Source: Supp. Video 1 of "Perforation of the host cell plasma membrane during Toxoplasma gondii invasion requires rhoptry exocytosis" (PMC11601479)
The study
The authors film T. gondii parasites interacting with cultured human foreskin fibroblasts, and use patch clamp and fluorescence imaging to ask what happens to the barrier integrity of the host plasma membrane around invasion and which parasite proteins matter.

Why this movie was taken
It is a basic example of the imaging assay, presumably with a wild-type (RH) parasite, although the strain is not stated for this clip. The host cell is loaded with the calcium indicator Fluo-4 (green, brighter when calcium rises). The parasite was pre-labelled with a fluorescent antibody to its surface protein SAG1 (red). Single merged panel; widefield, near-simultaneous two-colour imaging at 35–36 °C, 12.5 frames per second, 499 frames, about 40 s by the printed clock (hr:min:sec.ms). Scale bar 2 µm.

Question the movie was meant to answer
Does the host cell's calcium signal change while a parasite interacts with it, and if so, when and where relative to the parasite?

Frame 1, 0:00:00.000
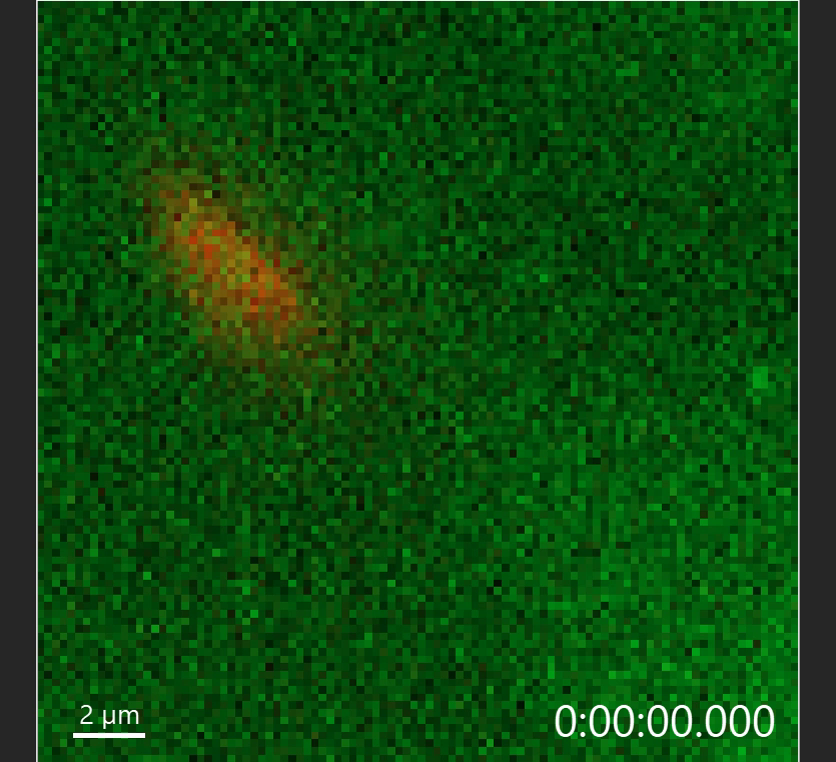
A *Toxoplasma* tachyzoite lies over or against a fibroblast that is still at calcium rest. The parasite is a single crescent-shaped cell driven by an actin-myosin motor beneath its membrane. From other work, it glides, attaches by its apical end, secretes micronemes and then rhoptries, and pulls itself through a ring-like moving junction into a vacuole made largely from host membrane. The host keeps cytosolic calcium near 100 nM against roughly millimolar calcium outside, so even a brief, small breach should let calcium in and brighten Fluo-4, first at the breach and then outward by diffusion. Release from host stores could also raise calcium, so place and timing matter.

Here the SAG1 antibody outlines one elongated body about 6–7 µm long, the size of a single tachyzoite. Because the label was applied beforehand, it marks the parasite surface but does not show whether the parasite is outside or already entering. Fluo-4 is dim throughout, with no focus beside either parasite end. It is somewhat stronger in the host region farther from the parasite, probably because the cell is thicker there and widefield collects more dye. The frame cannot yet show which end is apical or whether the parasite is firmly attached.

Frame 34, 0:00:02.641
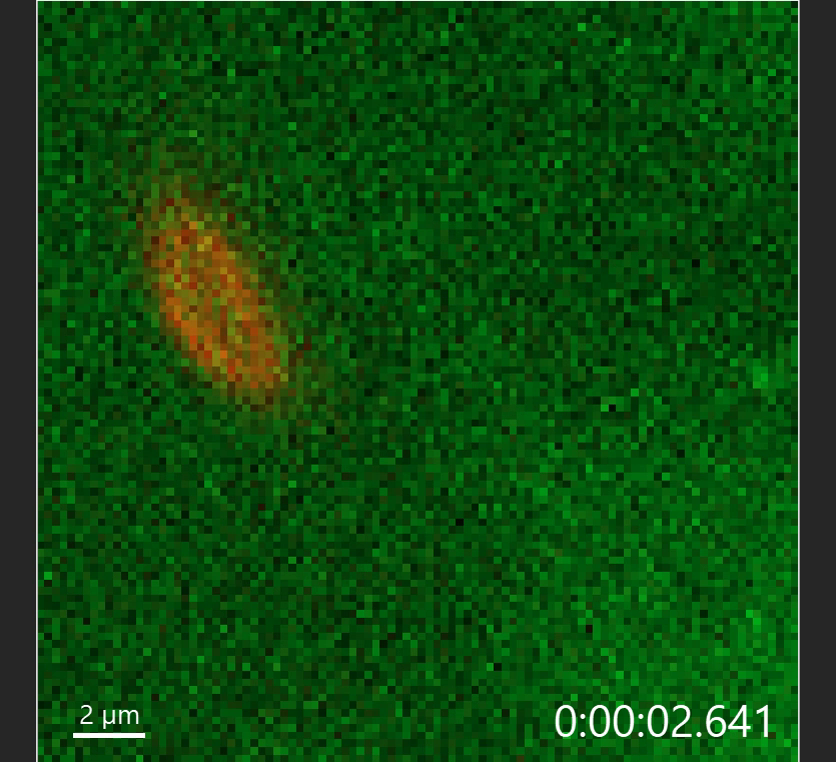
The tachyzoite is repositioning on the host, which stays at calcium rest. Over these 2.6 s its SAG1-labelled body first looks more bent, like a crescent seen from the side. It then swings by roughly 10–20° and shifts about 1 µm, with the end nearer the middle of the field moving more than the other. By the end its outline is straighter and sharper, so more of its surface now lies in the focal plane. A curved cell rolling and tilting as its motor pulls on surface adhesins would produce this combination. Passive rocking of a loosely attached parasite is also possible, since it has not travelled a body length. The pivoting argues against both poles being firmly anchored, but does not identify the apical end.

Fluo-4 shows no focus at either end and no spreading rise, so this contact has not let in detectable calcium or triggered visible store release. The body has not narrowed at a ring, so there is no sign of a moving junction.

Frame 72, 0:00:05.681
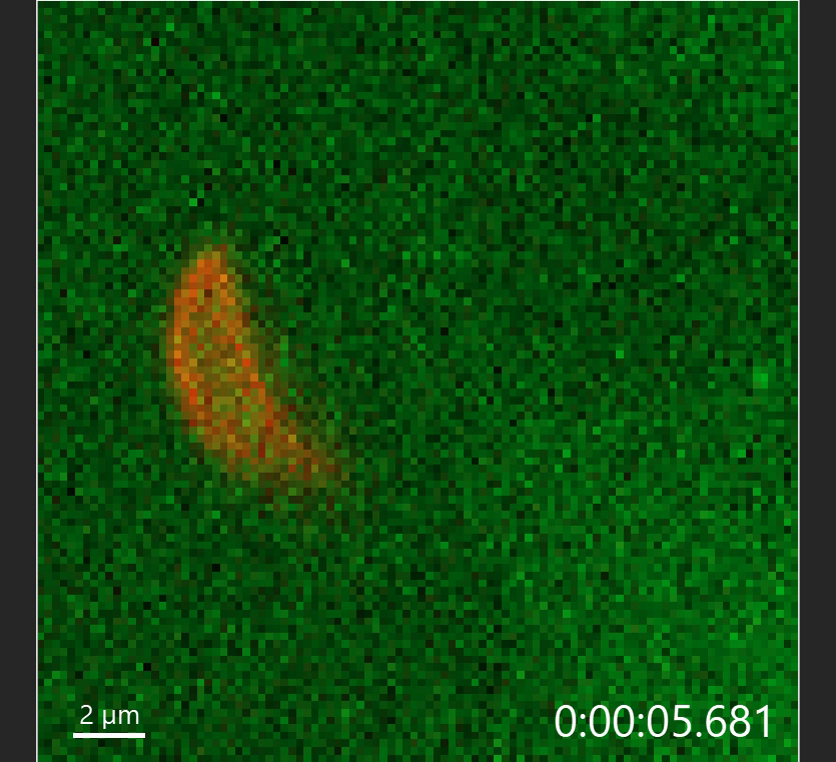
The tachyzoite changes from slow pivoting to a sudden lurch, most likely the flip that separates one gliding stroke from the next, while the host stays at calcium rest. For about 2.5 s its SAG1-labelled body stays nearly in place, eventually swinging about 20° toward the middle of the field. Within the next half second it swings back by some 30°, shows a clear crescent profile and shifts roughly 2 µm, with both ends displaced.

The centre of the body briefly reaches 6–9 µm/s, too fast for steady gliding. The far end, earlier hazy, is now sharp, while the end nearer the middle is blurred, so the cell has also tilted through the focal plane. In other work, a helically gliding tachyzoite rolls, lifts its apical end off the surface and flips back before gliding again (PMC3906025). That fits the speed, tilt and roll together, although a sudden passive release of adhesion could also do it. If it was such a flip, the hazy nearer end is the lifted, apical one. Its tapered look may come from defocus; with the whole body still mobile, nothing indicates a moving junction.

Fluo-4 shows no rise around either end, so this vigorous movement has caused no detectable calcium entry.

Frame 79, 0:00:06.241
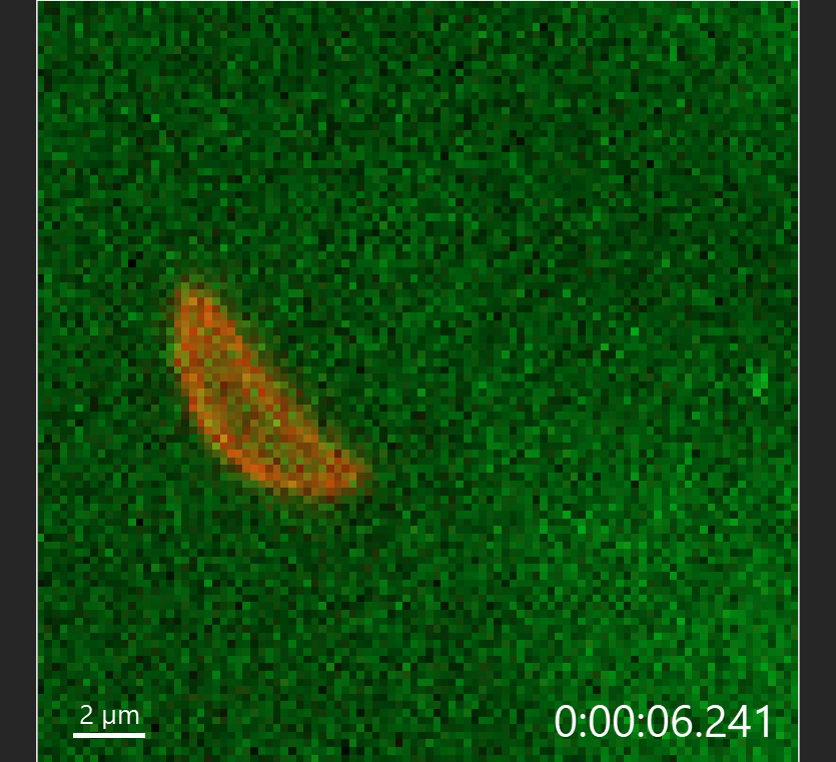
The tachyzoite has levelled out and is now sliding along its own curve, a short glide that fits its actin-myosin motor pulling on adhesins in firmer contact. The leading end, hazy before, snaps into focus within about 0.1 s, and most of the SAG1-labelled outline then stays sharp. Over the next half second that end advances roughly 0.7 µm while the trailing end follows by about 0.9 µm around the convex side, turning the body by some 10°. The speed, near 1.5–2 µm/s, lies within the gliding range known from other work. Because both ends follow the crescent's arc, circular gliding explains this better than rocking, though a passive pivot is not excluded over so short a path.

In focus, the leading end is full and rounded, confirming that its earlier taper was defocus. It is still probably apical. No constriction marks a moving junction, and Fluo-4 stays at its resting level beside both ends, so the host shows no detectable calcium response to this contact.

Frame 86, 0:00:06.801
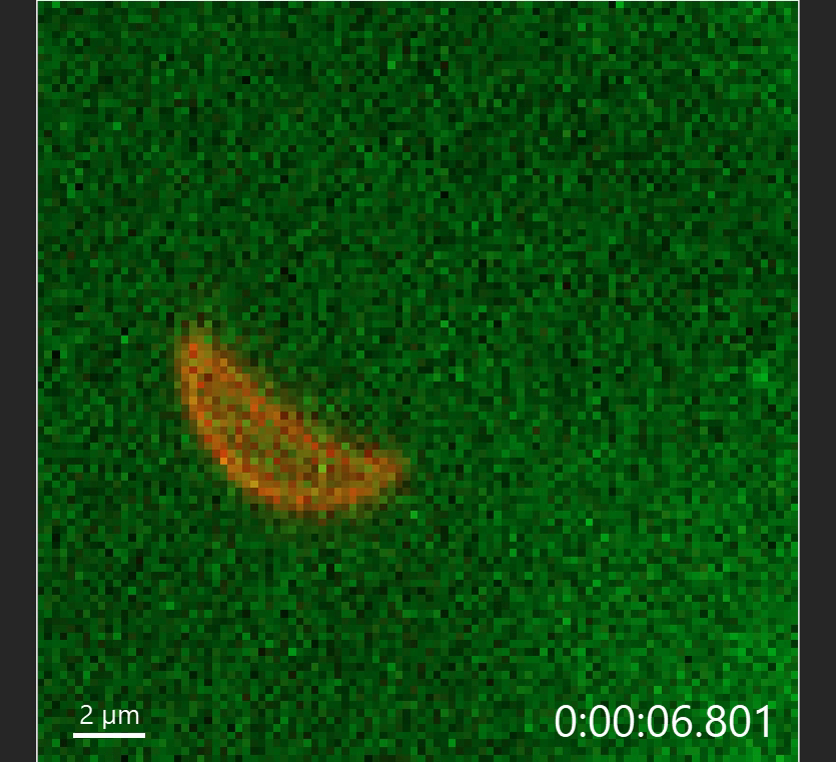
The tachyzoite keeps gliding along its own curve, at a fairly steady pace and without stalling. Over 0.56 s the leading end advances about 1.1 µm, curling toward the concave side, while the trailing end follows by about 1.3 µm along the body's axis. The whole cell turns by roughly 15°. Continued travel in one direction at about 2 µm/s strengthens the case for motor-driven circular gliding over a passive pivot. It also supports the leading end being apical, since tachyzoites glide apical end first.

The SAG1-labelled crescent now looks more strongly curved, with a narrower, upturned front, while its length stays near 7 µm. The body has probably rolled to show its curvature side-on, though active bending is possible. The narrower front remains fairly sharp, so its shape is not just defocus, but nothing shows a constriction moving back along the body, as invasion through a junction would produce.

Fluo-4 stays at rest around both ends; the isolated bright pixels flicker like noise. The parasite's gliding has still caused no detectable host calcium rise.

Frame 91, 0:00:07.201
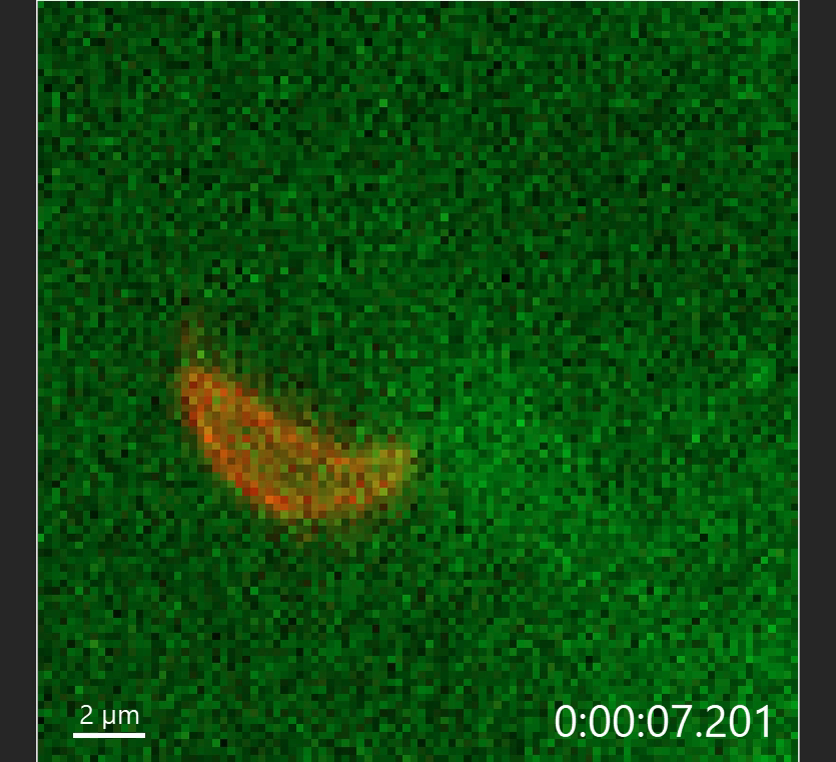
The host now shows its first local calcium rise, directly ahead of the tachyzoite's leading end. Fluo-4 stays at rest until the last 80 ms, then brightens in a diffuse patch a few micrometres across, touching and overlapping the tip, with no similar rise at the trailing end. This placement suits calcium entering through a small breach made by the apical end, perhaps as rhoptries discharge, and spreading by diffusion within one frame. Local store release could look the same, and a single frame cannot show how long the rise lasts.

Just before this, gliding slowed: the tip advanced only about 0.3 µm in 0.4 s, probably because it had attached. The sharp part of the rear moved roughly 0.8 µm, leaving a faint SAG1-labelled wisp, either shed surface material or a defocused posterior tip. The calcium site strengthens the leading end's identity as apical. No constriction shows entry has begun.

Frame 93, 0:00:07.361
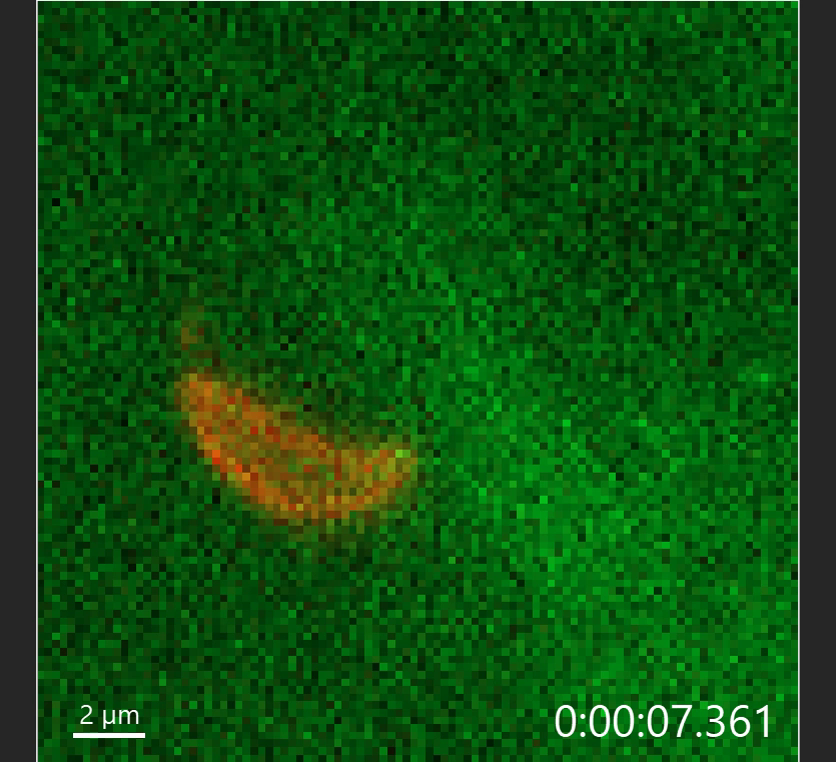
The host's calcium rise is growing and spreading away from the tachyzoite's apical end, which makes it a real signal rather than noise. It started in contact with the tip; within a further 80 ms Fluo-4 brightens most strongly about 2–3 µm ahead. By 160 ms the rise has become a broad band reaching several micrometres to both sides, with a plateau about 3–4 µm from the tip. Calcium and calcium-bound dye diffusing from a short influx at the apex could cover this distance, and the slight dimming 2 µm ahead, while the total signal still grows, suggests that spreading is overtaking supply. Thicker cytoplasm farther away could shift the apparent peak, and amplification by host stores is possible.

A second, much smaller Fluo-4 signal is beginning at the parasite's very tip. It sits just inside the SAG1 outline and is still hard to separate from the bright host behind it.

The parasite has almost stopped, with its tip fixed, which suits apical attachment. The SAG1 wisp stays behind the rear, now nearly separate, favouring shed surface material; gliding tachyzoites are known to leave SAG1-containing trails (PMC3906025). No constriction is visible, so calcium rose before any visible entry.

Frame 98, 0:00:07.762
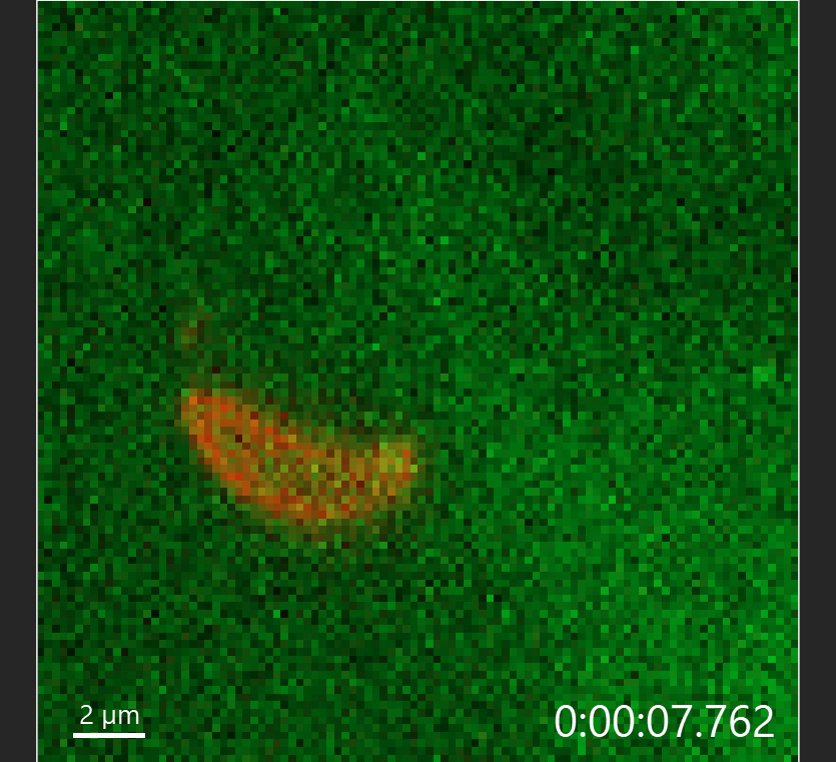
The host's calcium rise is already dying away, so whatever let calcium in near the parasite's apical end was brief. The total Fluo-4 signal ahead of the tip stops growing by about 7.4 s, roughly 0.3 s after onset, and has lost a third by 7.76 s. The band loses its edge, fading first on the parasite side while a weaker glow lingers farther off, where the cell already looked thicker. Without fresh supply, calcium would diffuse into the larger cytoplasmic volume and be buffered and pumped out. A sustained leak should keep a gradient highest at its source, and the host cytoplasm shows none toward the tip. The signal weakens as it spreads, which argues against a self-amplifying store wave, though one local store release is not excluded. If a breach opened, it probably closed or became blocked within about 0.3 s.

A compact Fluo-4 spot, about 1 µm wide, now stands out just behind the tachyzoite's tip and strengthens while the host fades. Because it does not spread into the host, it is probably dye or calcium held at the apex, or host cytoplasm confined there, rather than an open leak.

The tip stays fixed while the rear shifts about 0.5 µm, widening the gap to the stationary SAG1 wisp. This suits an anchored apex with a slight pivot or tilt; no constriction yet shows entry.

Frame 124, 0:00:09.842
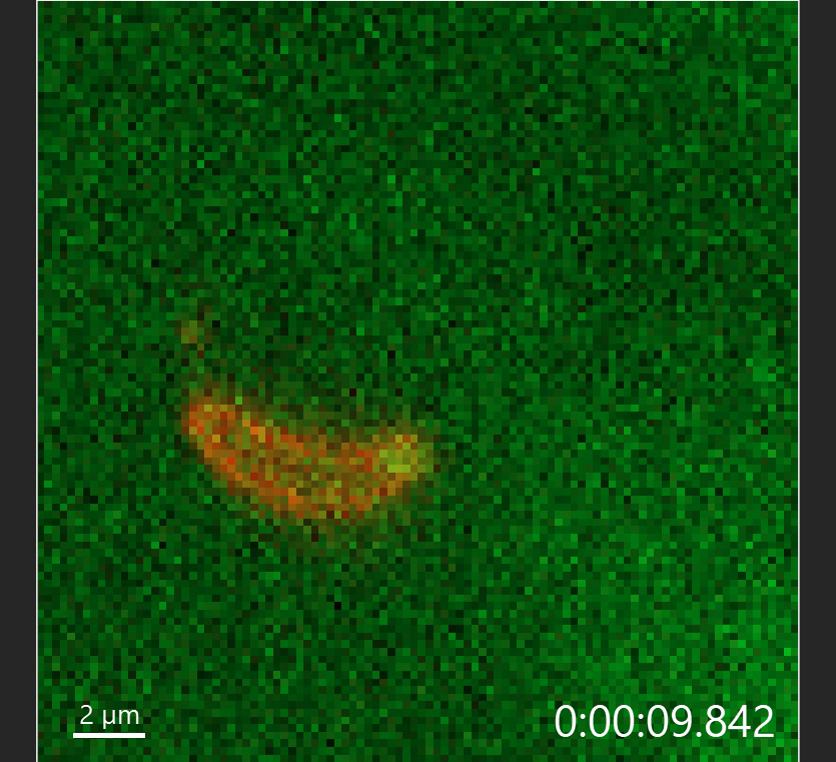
The host has largely cleared its calcium transient. Over 2.1 s Fluo-4 ahead of the parasite sinks gradually, mostly within the first 1.5 s, toward the resting pattern, leaving the far, probably thicker cytoplasm only slightly brighter. This slow tail fits dilution, buffering and pumping after a brief influx, and no second burst interrupts it.

Meanwhile the Fluo-4 spot at the tachyzoite's apex persists and grows by roughly a third. It keeps to about 1 µm, just inside the SAG1 outline and a constant 5.3–5.6 µm from the rear. Because it strengthens as the host signal falls and does not spread, it is unlikely to be a large ongoing leak. It could be host dye that has passed into the parasite's apex and reports calcium there, or host cytoplasm gathered around the tip.

The tip edges forward roughly 0.4 µm while the rear and wisp barely move, suggesting slight stretching or levelling of an attached cell. No constriction shows entry.

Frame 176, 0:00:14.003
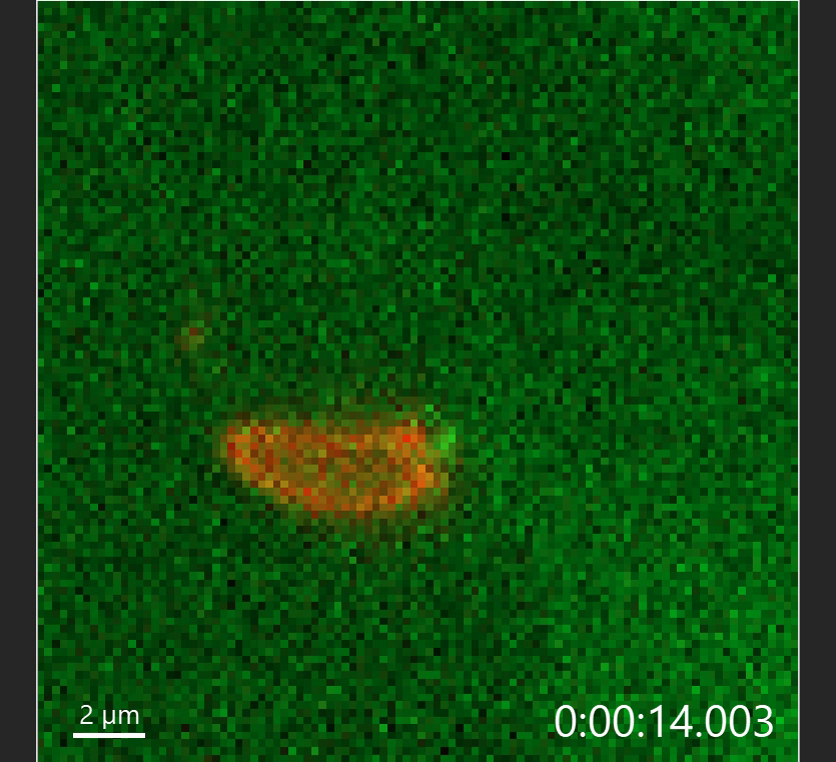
The tachyzoite is moving forward slowly and is probably starting to enter, because its apical Fluo-4 spot is passing the front of the SAG1 label. Its rear advances about 1 µm, mostly in the last 2 s, and the labelled tip about half as far. The SAG1-labelled body turns level, straightens and looks shorter and blunter. From about 12.7 s the SAG1 along its front edge brightens, as if surface label has begun to be held back there. Tilting into the host could add to the shortening. The wisp stays behind, clearly separate, so shed surface material is now the best reading.

The spot brightens and tightens by about 12.6 s, then advances from just inside the SAG1 outline to just beyond it by about 14 s. All along it stays 5.3–5.8 µm from the rear, so it travels with the parasite's apex. That favours dye or calcium inside the tip, or host material carried on it, over a fixed patch of host cytoplasm. Its brightness could mean more dye or higher calcium.

No second rise spreads through the host, arguing against a large leak. No constriction is visible, so a moving junction remains an inference.

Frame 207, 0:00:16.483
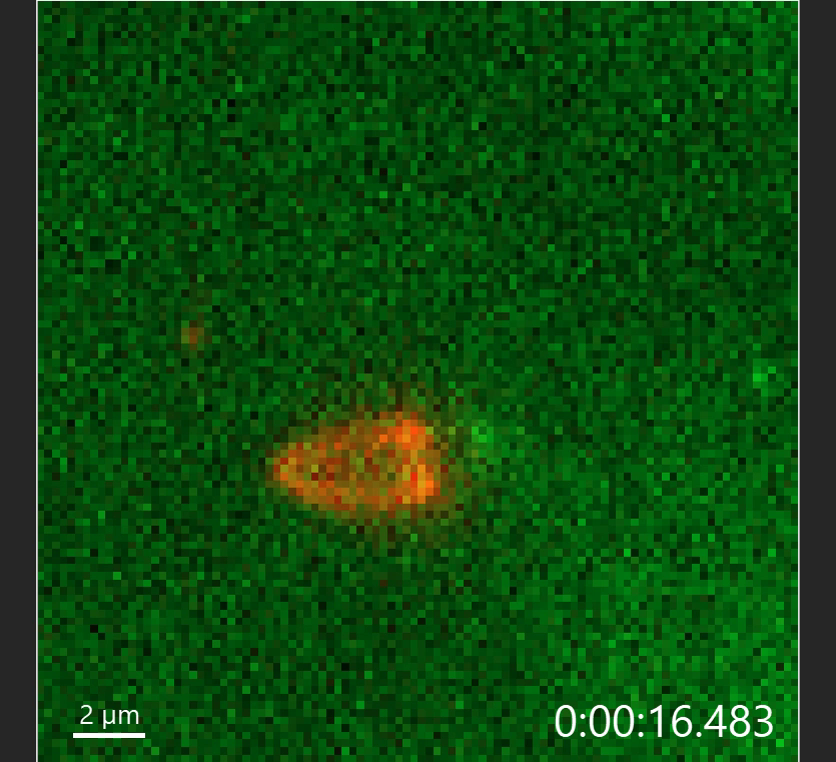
The tachyzoite is now very probably invading, driving its front quarter into the host through a fixed line. Over 2.5 s its rear advances about 1.3 µm at a fairly steady 0.5 µm/s, while the front edge of the SAG1 label stays nearly put, brightens and becomes blunt. The Fluo-4 spot moves ahead by about 1.1 µm, so it stays roughly 5.5 µm, almost one parasite length, from the rear. This argues against shrinkage or tilt: the whole cell is passing a stationary boundary. That boundary is probably the moving junction, which in other work strips SAG1 antibody from the entering surface, leaving the internal part weakly labelled or unlabelled. This explains why no constriction was visible.

The spot's travel with the apex continues to favour signal inside or carried on the parasite tip, though host cytoplasm or vacuole at the apex remains possible. The spot weakens by about a quarter, and no second calcium rise spreads through the host, so entry proceeds without a large leak.

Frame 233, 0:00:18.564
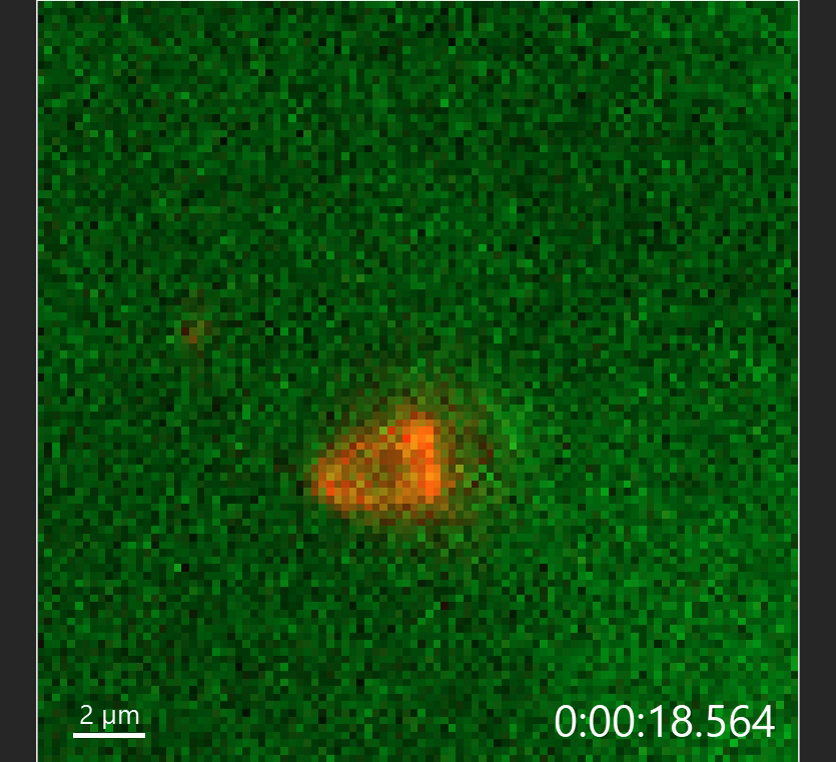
The tachyzoite keeps invading at an unhurried, steady pace, its motor pulling the body through a junction that stays fixed on the host. The rear advances about 1 µm in 2.1 s, again near 0.5 µm/s, while the SAG1 front edge nearly holds its place. The labelled part shortens from roughly 4.6 to 3.6 µm. The Fluo-4 spot ahead moves on by about 0.8 µm, still nearly one parasite length from the rear. So roughly 40% of the cell is now inside.

The front edge changes from two bright shoulders into a straighter, continuous bright band, as expected if the junction holds back antibody-bound SAG1 and piles it up. The haze just beyond is probably defocused glow, though some label may pass through. The Fluo-4 spot keeps fading, and a faint arc begins to show around it at the entering apex. The arc suits host cytoplasm pushed aside there, while the spot still moves as part of the tip. No calcium rise spreads, so entry proceeds without a detectable leak.

